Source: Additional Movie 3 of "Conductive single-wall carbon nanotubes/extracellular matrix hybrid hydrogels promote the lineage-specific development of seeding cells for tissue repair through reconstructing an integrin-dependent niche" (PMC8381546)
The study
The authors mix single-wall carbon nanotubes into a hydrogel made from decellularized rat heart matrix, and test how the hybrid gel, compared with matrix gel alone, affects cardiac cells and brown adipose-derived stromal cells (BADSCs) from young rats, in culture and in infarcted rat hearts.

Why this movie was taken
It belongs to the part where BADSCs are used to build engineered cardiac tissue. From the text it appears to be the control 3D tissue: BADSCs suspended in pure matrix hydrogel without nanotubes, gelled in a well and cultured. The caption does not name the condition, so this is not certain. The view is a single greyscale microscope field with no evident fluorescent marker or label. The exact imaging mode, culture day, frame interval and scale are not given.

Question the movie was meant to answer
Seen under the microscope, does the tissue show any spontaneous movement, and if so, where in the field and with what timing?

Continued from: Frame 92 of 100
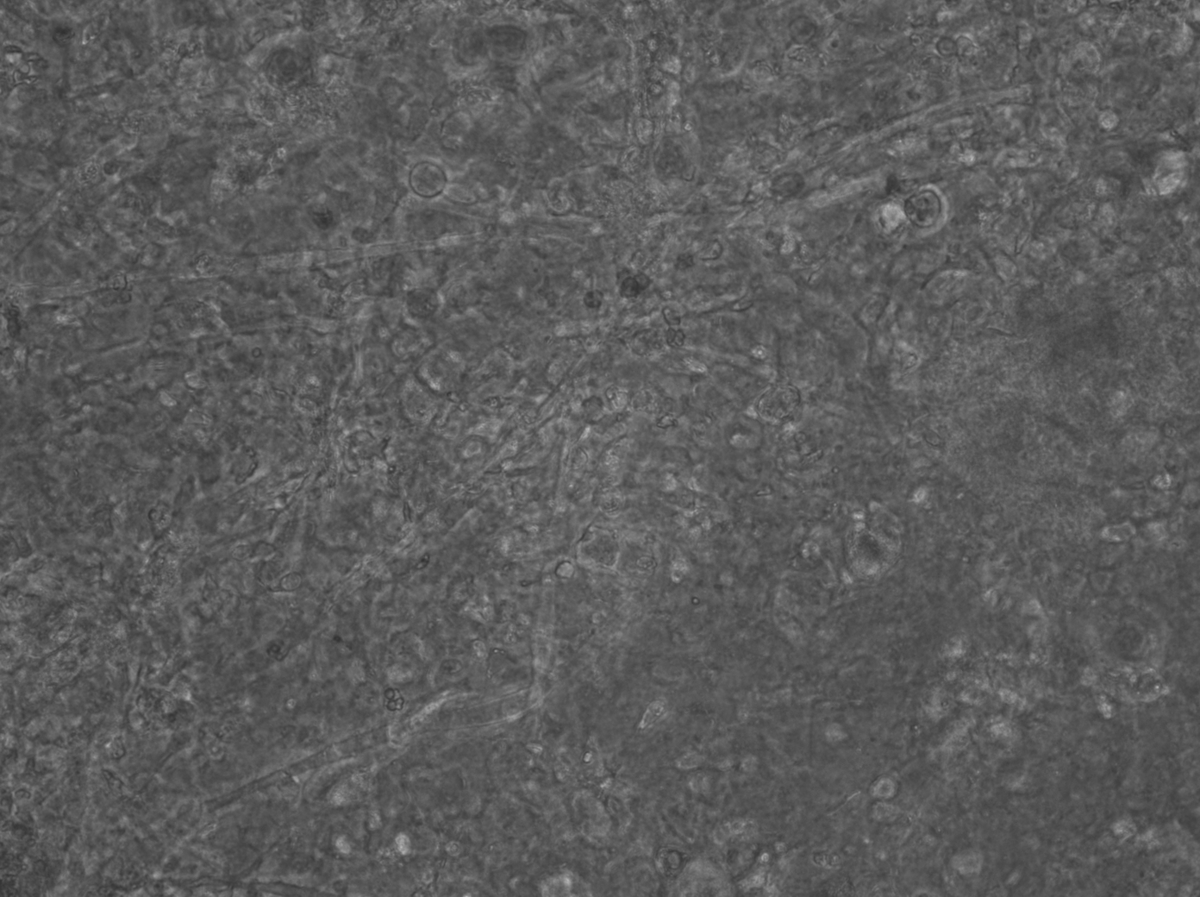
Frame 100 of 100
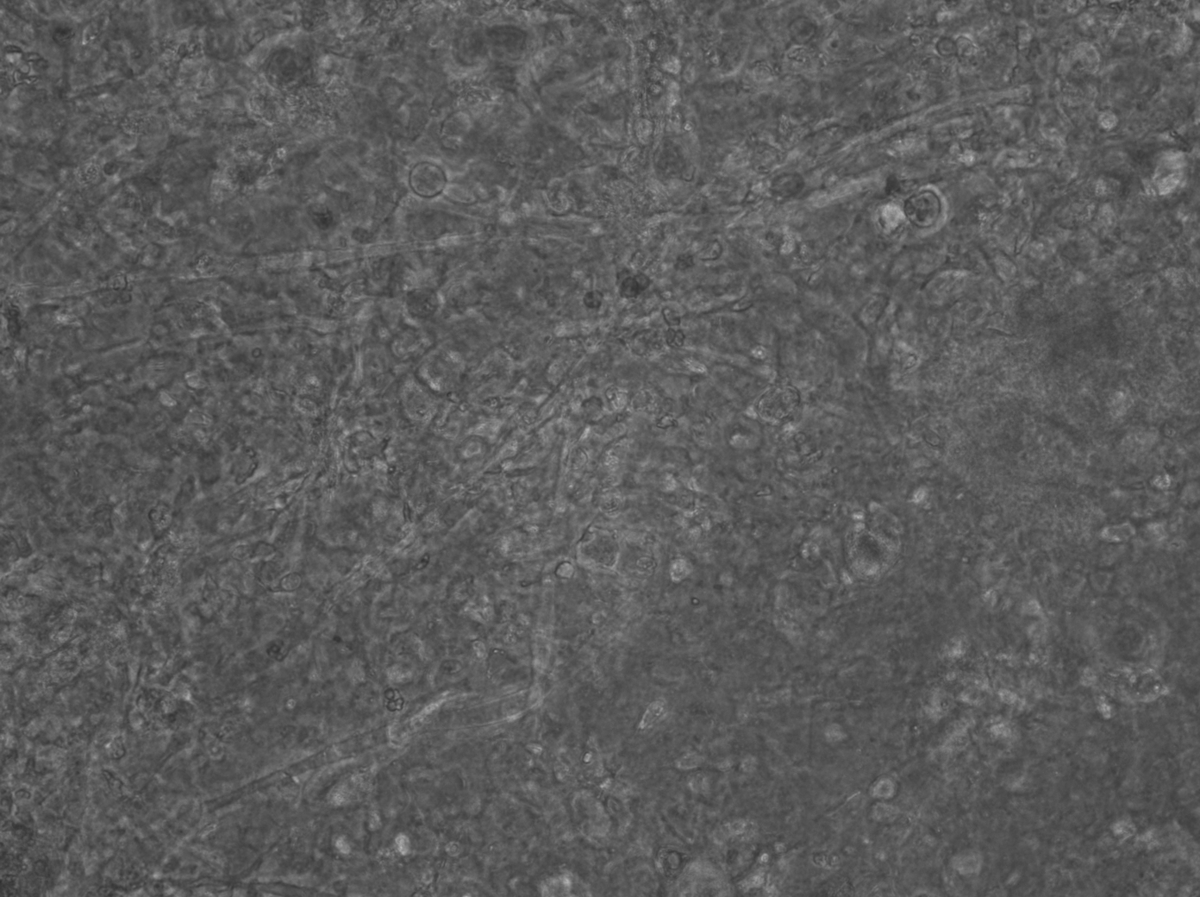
The tissue ends the movie in the pause between beats. No full contraction occurs from frame 92 to frame 100; the opposed strands creep slightly inward over the last four frames, perhaps the start of an eighth beat, but the record stops before it develops. The crowded, fibre-rich region opposite the sparse gel stays still here as well, as expected during relaxation.

The faint cell in the sparse gel goes on spreading, and its granules now form a longer, looser patch. The small round body beside the polygonal cell becomes brighter and more compact. Both continue slow changes already under way, while the polygonal cell stays fixed, so they are local cell activity and not beats.

Overall, the elongated, partly aligned network contracts seven times as a unit, pulled toward a central zone where its strands converge. Calcium imaging and sarcomere staining would separate cells that drive the beat from those that are carried by it.

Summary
This is probably an engineered cardiac tissue, with brown adipose-derived stromal cells cultured in heart-matrix gel, and it beats. Seven times, long strands on opposite sides of a central zone are drawn toward each other, the strand junction is tugged toward the same zone, and everything springs back. The movement is very small, about a quarter of one percent of the field's width between the two far sides, but it repeats in the same places and directions. Opposite sides move in opposite directions, so it is tissue deformation and not a shift of the field. The likely cause is cardiomyocyte-like cells that excite themselves, raise calcium and shorten sarcomeres, with the force passed along strands and matrix. The movie shows only the mechanical result.

A second, slower activity goes on in a few cells. A faint granular cell in the sparse gel, another granular cell nearer the edge and a small round body beside a polygonal cell change gradually through the movie while their neighbours stay fixed. This looks like reshaping, crawling or movement in depth, not beating.

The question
Yes, the tissue moves spontaneously, with no stimulus evident. The movement is strongest in the two opposed long strands and the tissue around and beyond them, including the rounded pair that rides on one strand, and at the strand junction. The crowded centre where the pulls meet, the sparse gel and the tissue farthest from the strands move little. Peaks fall at frames 6, 17, 30, 43, 59, 72 to 73 and 88 to 89, which gives intervals of 11 to 16 frames with longer ones later. The measured sites move in step within one frame. The inward pull takes about two to eight frames to build and usually one to three to let go. The real frame interval is unknown, so no rate per minute can be given, and a faster beat sampled too slowly could look like this. If this is the nanotube-free control, matrix gel alone supports coordinated beating here.

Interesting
First, strands on three sides are pulled toward one zone. The driving cells may lie there, or contractile strands may meet there and balance. I am confident of the pattern but not of the source. Calcium imaging, then cutting one strand with a laser, would show whether the others still move.

Second, the pull builds slowly and releases abruptly, the reverse of ordinary cardiac muscle. Under-sampling of a faster, slightly irregular beat is my preferred guess; a true slow build-up of tension is the alternative. Recording at a high, known frame rate would settle it.

Third, the sites move in step, but this does not prove electrical coupling, because a contracting patch can drag passive cells. In other cultures, beating adipose-derived cells contract in synchrony and carry connexin 43 between them [PMC7810870], and fibroblasts can also link cardiomyocytes electrically [PMC3123623]. Blocking gap junctions, or stopping contraction with a myosin inhibitor while imaging calcium, would separate shared excitation from shared pull.

